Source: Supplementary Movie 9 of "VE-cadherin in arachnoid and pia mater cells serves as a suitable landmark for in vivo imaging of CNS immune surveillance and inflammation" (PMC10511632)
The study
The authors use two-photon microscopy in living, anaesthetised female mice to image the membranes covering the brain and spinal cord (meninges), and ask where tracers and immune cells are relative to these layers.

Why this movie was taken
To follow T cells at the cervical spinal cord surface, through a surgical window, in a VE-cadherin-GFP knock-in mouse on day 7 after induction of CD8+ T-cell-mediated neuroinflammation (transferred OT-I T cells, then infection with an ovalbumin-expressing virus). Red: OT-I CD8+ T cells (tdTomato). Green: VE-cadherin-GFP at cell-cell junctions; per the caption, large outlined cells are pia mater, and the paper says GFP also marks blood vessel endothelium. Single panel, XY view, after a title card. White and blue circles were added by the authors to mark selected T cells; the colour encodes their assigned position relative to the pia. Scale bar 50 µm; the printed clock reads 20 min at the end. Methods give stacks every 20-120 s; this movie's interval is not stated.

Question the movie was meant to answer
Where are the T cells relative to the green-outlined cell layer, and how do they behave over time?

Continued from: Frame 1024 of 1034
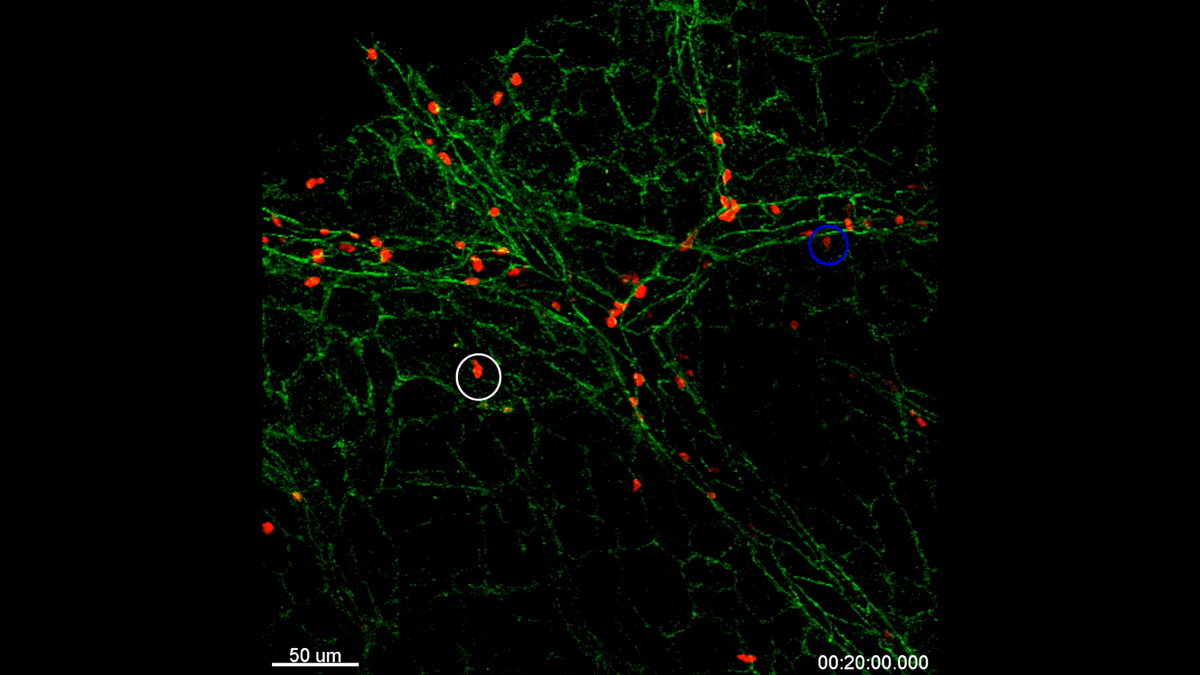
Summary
OT-I CD8+ T cells patrol an inflamed cord surface covered by a persistent pial mesh and branching vessels, both outlined by VE-cadherin-GFP. From 0:00, most T cells lie along the vessels. Early junction losses and returns (0:30–2:00) were probably depth shifts of the living cord. From about 3:00 junctions stay largely visible, and individual T cells can be followed crawling along vessels at roughly 9–18 µm/min: along both borders of the right limb (3:00–5:30), in opposite directions in the vertical vessel (5:30–8:30), and along the left limb to the branch (11:00–17:30). T cells inside inflamed cervical cord vessels were reported to crawl at 8–15 µm/min [PMC5387098], so wall crawling fits better than free transport in blood. Groups form and disperse as cells pause: at the right-limb corner (3:30–5:30, again by 20:00), in the left limb (12:30–13:00, 17:30) and near the branch point. The area occupied by T cells rises by about half from 2:00 to 20:00 while junction signal changes little, so more cells probably arrived.

Away from vessels, T cells differ in pace. The white-circled cell stays near its start until 6:30, then crawls and pauses, ending about 43 µm away relative to the tissue. The blue-circled cell's mark moves about 53 µm, slowly, ending beside the right limb, while its neighbour stays within about 2–4 µm. This is independent migration if the authors' tracking through its faint periods is right.

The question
Partly answered by the images, and completed by the caption. Laterally, T cells concentrate along vessels and fewer overlie pial cells (0:00, 2:00, 13:00, 20:00). They crawl and pause along vessels, and crawl, pause or hold outside them. The white-circled cell's pauses are best seen at 9:30–10:30 and 15:30–20:00.

For depth, the authors' key says white circles mark T cells above the pia, on its subarachnoid side, and blue circles T cells below it. By that key, motile T cells occupy both sides. This XY view cannot check the assignments, although the white-circled cell is bright and the blue-circled one faint, as expected if it is deeper. The study's Movie 10 shows side views of other cells labelled above and below the pia. In the present movie, no crossing of pia or vessel wall can be established.

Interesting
1. T cells repeatedly gather where the vertical vessel meets the right limb, and cells crawl toward it along both. Slow flow or locally high adhesion molecules could make confluences holding sites. The recurrence is fairly certain; the cause is not. Test with a plasma dye and fast imaging, VCAM-1/ICAM-1 labelling, and antibodies blocking α4 or LFA-1 integrin.

2. The white-circled T cell alternates between crawling and extending arms in place over intact pial outlines. It may be searching for antigen: in related work, antigen on brain endothelium made naive OT-I cells stop and probe in culture, and slowed OT-I crawling in cord vessels [PMC10229608]. I am confident of the behaviour, but only one cell was followed closely. Test with a calcium reporter for receptor signalling, labelled antigen-presenting cells, and mice with or without ovalbumin in the CNS.

3. A T cell at the left border of the lower diagonal vessel departs from it at about 11:30 and crawls over the pial area, about 33 µm by 14:00. It could have left the vessel, or lain outside the wall all along; I am unsure which. T cells outside the left limb are weaker evidence of exit, because two were already visible there at 1:30, when the depth differed. Test with continuous z-stacks, a plasma dye and photoconversion of vessel-associated T cells.

